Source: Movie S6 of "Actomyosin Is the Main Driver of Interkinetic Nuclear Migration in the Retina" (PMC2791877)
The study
The authors film nuclei moving along the apicobasal axis of the retinal neuroepithelium, a sheet of elongated progenitor cells in living zebrafish embryos, and test which parts of the cytoskeleton are involved, using morpholinos, a dominant-negative protein and drugs.

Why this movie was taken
It belongs to the tests of microtubule involvement. Centrin2, a centrosomal protein that forms an interface between microtubules and the centrosome, is knocked down; the caption says with the splice-blocking morpholino. H2B-RFP (red) labels nuclei and γ-tubulin-YFP (green) labels centrosomes. Single panel, in vivo confocal time-lapse, embryo 28 hours postfertilization at the start. One frame every 2 min, 20 frames, with a printed clock from 0 to 38 min. No scale bar is visible in the frames supplied, and the apical and basal sides are not labelled. No control embryo is shown alongside.

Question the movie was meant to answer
When centrin2 is knocked down, where are the centrosomes over time, how do the nuclei move, and where do any cell divisions take place?

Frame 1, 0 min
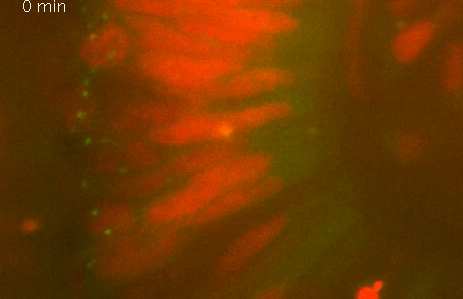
The retinal neuroepithelium is a pseudostratified sheet of progenitors, each spanning from the apical surface to the basal side. In other work on vertebrate neuroepithelia, interphase centrosomes sit at the apical endfeet, nuclei occupy different depths, and nuclei move apically to divide before returning to deeper positions. Microtubules running between centrosome and nucleus could pull the nucleus along, while actomyosin could instead squeeze or push it. Depleting centrin2 probes the first idea, since a weakened centrosome–microtubule link might release centrosomes from the apical surface, stall nuclei or misplace divisions.

At the start, the epithelium still looks polarised. Most γ-tubulin-YFP puncta line up along one margin, which I take to be apical, with a few slightly deeper. The H2B-RFP nuclei are mostly elongated along the apicobasal axis and staggered in depth, while diffuse YFP fills the largely nucleus-free basal zone, probably basal cytoplasm. One large, round, mottled chromatin mass lies at the apical margin with puncta near opposite sides, so that cell is probably in or near mitosis; a single frame cannot say whether it is entering division or is a pair of reforming daughters seen overlapped. A bright spot on a deeper nucleus appears in both channels; it could be a displaced centrosome, but an aggregate or debris is equally plausible. Without a control, the degree of knockdown cannot be judged here.

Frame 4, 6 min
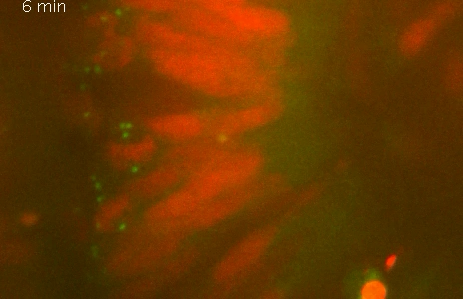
Progenitors are entering and completing mitosis near the apical side, so knockdown here has not prevented bipolar spindle assembly. Just beneath the apical row, one dim, rounded nucleus condenses by 4 min and by 6 min forms a compact bar with γ-tubulin puncta on opposite sides. This is probably a metaphase plate, with its spindle roughly parallel to the apical surface. A neighbour looks similar but less clear. These centrosomes lie slightly deeper than the apical row, as expected for spindle poles in rounded cells, so their depth alone does not indicate detachment. A close pair beside one pole, also well below the row, may belong to another cell and is harder to explain.

The large mottled mass seen at the start resolves into two chromatin masses by 2 min, and a gap opens between them along the apical margin by 4 min. They are round and mottled rather than compact bars, so they are probably daughters already decondensing after a division that finished around the start; the two blur together again by 6 min. Deeper interphase nuclei show little net migration. The deep YFP spot persists but remains ambiguous.

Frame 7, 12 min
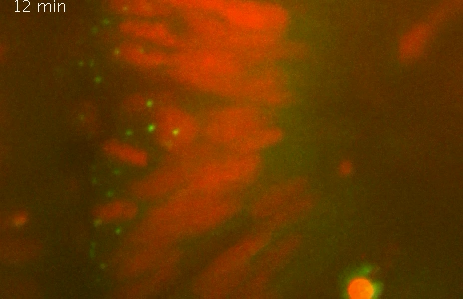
A progenitor just basal to the metaphase cell now seems to be entering mitosis away from the apical surface, its centrosomes travelling to the nucleus more than the nucleus travels to them. One punctum of the close pair noted at 6 min separates basally by 8 min. By 12 min a γ-tubulin punctum overlaps the nucleus and another lies just apical to it, while the nucleus rounds up with little net apical movement. This suggests prophase with centrosomes moving in for spindle assembly. The pair already lay well below the apical row when first clear, so its release from an endfoot is inferred, not seen. In the study's control movie with centrin2-GFP, centrosomes also join the nucleus around mitosis, but after that nucleus has come up beneath the endfoot; whether the greater depth here reflects knockdown cannot be told from one cell. Matching puncta across 2 min gaps is uncertain, and another punctum nearby has no clear owner.

The metaphase cell still holds a bar of chromatin at 12 min, with no anaphase, but the plate tilts by roughly 25° from 6 min, so its spindle is not yet fixed. Its neighbour now looks more convincingly like a second plate between puncta. Farther along the epithelium, two parallel chromatin bars emerge; they could be anaphase sisters, but the puncta do not clearly bracket them. The earlier deep YFP spot fades, leaving its identity unresolved.

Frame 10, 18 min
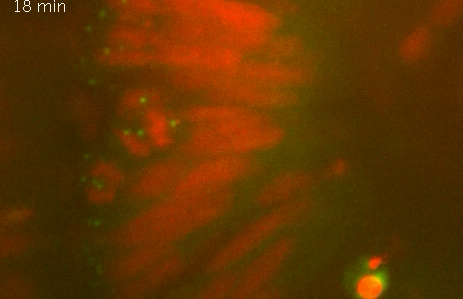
The progenitors carry mitosis through chromosome segregation, so those caught here still build working bipolar spindles. The apical metaphase cell enters anaphase between 12 and 14 min, after holding its plate for at least 6 min. Its spindle axis is oblique rather than planar, tilted about 30° from the apical surface, so by 16 min one sister chromatin mass lies clearly deeper than the other, close to a γ-tubulin punctum. The shallower sister now lies beside chromatin probably from the neighbouring plate, with puncta between them; whether that plate also divided is unclear.

The deeper cell confirms the prophase reading: its chromatin becomes irregular by 16 min and forms a plate by 18 min between an apical and a basal punctum. Its spindle therefore points roughly apicobasally, though it may yet rotate. It sits just behind the apical divisions, perhaps from crowding or from knockdown; no control separates these. The previously ownerless punctum now overlaps a rounder nucleus, perhaps another prophase. Interphase nuclei show little clear net migration.

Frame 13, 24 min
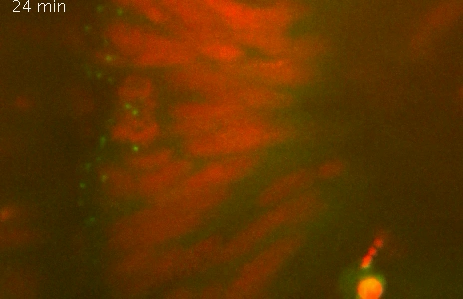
The deeper mitotic cell reorients its spindle, showing that its centrosomes still position a bipolar spindle despite centrin2 knockdown. Its plate, flanked by apical and basal γ-tubulin puncta at 18 min, has turned by 20 min so that the puncta lie roughly parallel to the apical surface. It keeps that orientation through 24 min without anaphase. Astral microtubules pulled by cortical dynein probably drive this fast turn. The chromatin also ends closer to the apical side, so the deep position was at least partly temporary.

The apical divisions are finishing. The daughters' chromatin spreads, dims and blends with interphase nuclei, while a punctum beside one daughter shifts to the apical margin by 22 min, probably a centrosome returning to an endfoot. The neighbouring rounded nucleus, the possible prophase, has a punctum that moves toward the reoriented spindle's near pole; its partner is not identifiable, so its stage stays open. Other interphase nuclei show no clear directed migration.

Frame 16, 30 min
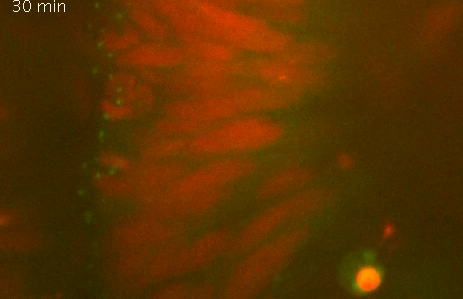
The deeper mitotic progenitor completes chromosome segregation at the apical side, so its off-apical position was temporary. Its plate still lies between its γ-tubulin puncta at 26 min, then has split by 28 min, after at least 8 min as a plate. By 30 min the sister chromatin masses lie well apart along the apical margin, each with a punctum on its outward side, so the spindle kept the orientation it reached by 20 min. The whole figure has also moved apically, probably through cell rounding, cortical tension or astral pulling; the movie cannot separate these.

The neighbouring rounded nucleus now looks more convincingly prophase or prometaphase. By 28 min it is mottled, with two puncta separated across it, and by 30 min its chromatin is patchy and ring-like around one punctum, while the other is no longer distinct. It too shifts slightly apically. Most interphase centrosomes remain in the apical row, and other nuclei show no clear directed migration.

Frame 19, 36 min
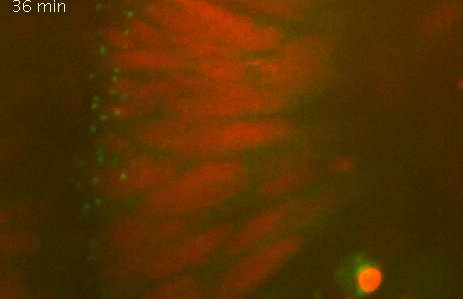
The last mitosis enters telophase at the apical side, so this progenitor completes nuclear division there despite centrin2 knockdown. The sister chromatin masses are still compact bars at 32 min, then dim and lose their sharp edges by 36 min. They dim more than the surrounding interphase nuclei, so bleaching alone does not explain it; chromatin decondensation probably does, though some may be leaving the focal plane. The sisters also end about a third closer together than at 30 min, perhaps because the stretched pair relaxes after spindle disassembly; cytokinesis itself is not visible.

Near the daughter farther from the mottled neighbour, two clustered γ-tubulin puncta move apart, one ending slightly deeper over a nucleus. It could be that daughter's centrosome or a neighbour's preparing for mitosis.

The mottled neighbour forms no plate: its chromatin smooths and blends with adjacent nuclei by 36 min, although two puncta still lie close together at its edge. That weakens my prophase reading; it may instead have been a decondensing daughter, or have drifted out of focus. Most centrosomes stay near the apical surface, and deeper nuclei still show no clear directed migration.

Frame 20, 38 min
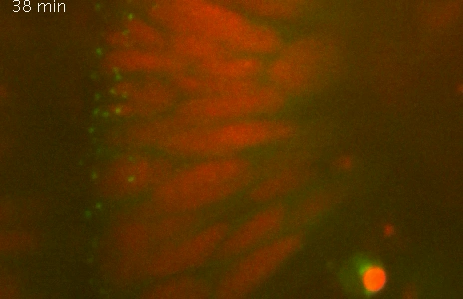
The neuroepithelium ends the movie still polarised, with most γ-tubulin puncta along or just beneath the apical margin and no new metaphase plate or anaphase. Of the last daughters, one persists as a small chromatin patch overlapped by a punctum, no dimmer than at 36 min, while the other fades further and is almost lost. Continued decondensation would fit, but a difference this unequal may also mean that the fading daughter is leaving the focal plane. The deeper nuclei keep their outlines over these 2 min, so the tissue itself has hardly shifted.

Beside the fading daughter, the nucleus that a punctum had reached by 36 min is now distinct, round and patchy, with that bright punctum over its chromatin and a fainter one near its edge. It may be a further progenitor preparing for mitosis, though the movie ends before a plate could confirm it. The earlier mottled neighbour, on the far side of the other daughter, stays blended with adjacent nuclei and keeps two puncta close by, so its stage remains open.

Over 38 min, centrosomes stay mostly apical and the followed divisions finish near the apical side despite centrin2 knockdown. Deeper nuclei show no clear directed migration, but in so short a window that cannot be called a block.

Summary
Retinal progenitors span the epithelium, keep most γ-tubulin-YFP centrosomes near the apical surface, and bring nuclei there to divide. With centrin2 knocked down, this organisation largely persists from 0 to 38 min. One cell just beneath the apical row forms a metaphase plate by 6 min and enters anaphase between 12 and 14 min, along an axis tilted about 30° from the surface. A daughter's centrosome then returns to the apical row between 16 and about 26 min.

A deeper progenitor is the most informative. Its puncta already lie below the apical row by 2–6 min and move deeper to meet its rounding nucleus by 12 min. Its chromatin forms a plate by 18 min, and the spindle turns roughly parallel to the surface by 20 min. From 16 to 28 min the whole spindle shifts apically by slightly more than one plate length; anaphase is visible at 28 min, and chromatin decondenses by about 36 min. Actomyosin-driven rounding could carry it apically, but no force is measured.

Other nuclei show no clear directed migration.

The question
Partly answered. Most centrosomes stay along or just beneath the apical margin, but some meet a deeper nucleus, clearest at 12 min. That nucleus then reaches the apical side with its centrosomes (12, 18, 24, 30 min), so apical movement remains possible and is not simply a pull toward centrosomes fixed at the endfoot. Most of its movement occurs during mitosis. The followed divisions segregate chromosomes at or just beneath the apical surface (14–16 and 28–30 min). In the study's control movie with centrin2-GFP, centrosomes also leave the apical site around mitosis, so departure in itself is not abnormal; there, however, the nuclei already lie beneath the endfoot. Whether the greater depth here comes from knockdown, or whether microtubules are dispensable, cannot be judged from one cell, without a matched control, a measure of knockdown or longer tracking.

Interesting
1. The deeper progenitor's spindle turns by nearly 60°, from near apicobasal to near planar, within about 2 min and before anaphase, while the earlier cell's spindle rocks by about 40° (6–14 min). Cortical dynein pulling on astral microtubules may survive centrin2 loss. I am fairly confident of the turn, not the mechanism. Three-dimensional spindle imaging with dynein or LGN disruption would test it.

2. This cell builds its plate before reaching the apical side, so mitotic entry may not require arrival there. I am moderately confident; knockdown or crowding could cause the delay. Timing nuclear envelope breakdown against depth in control, morphant and rescued embryos, with a membrane label, would separate these.

3. Beyond the basal side, a bright, compact H2B-RFP body carries a YFP halo (from about 4 min to the end). Separate RFP streaks beside it come and go between frames, most clearly as a chain at 24 min, so they look transient rather than a lasting extension; passing cells such as blood cells are one guess. The body may be a dying cell or a phagocyte with engulfed chromatin, since a few microglial precursors are reported in the vitreous space or choroid fissure at 26–30 hours [PMC8651297]; morpholino toxicity is also possible. My confidence is low to moderate. Active-caspase staining, a macrophage reporter and control or p53 morpholinos would test this.

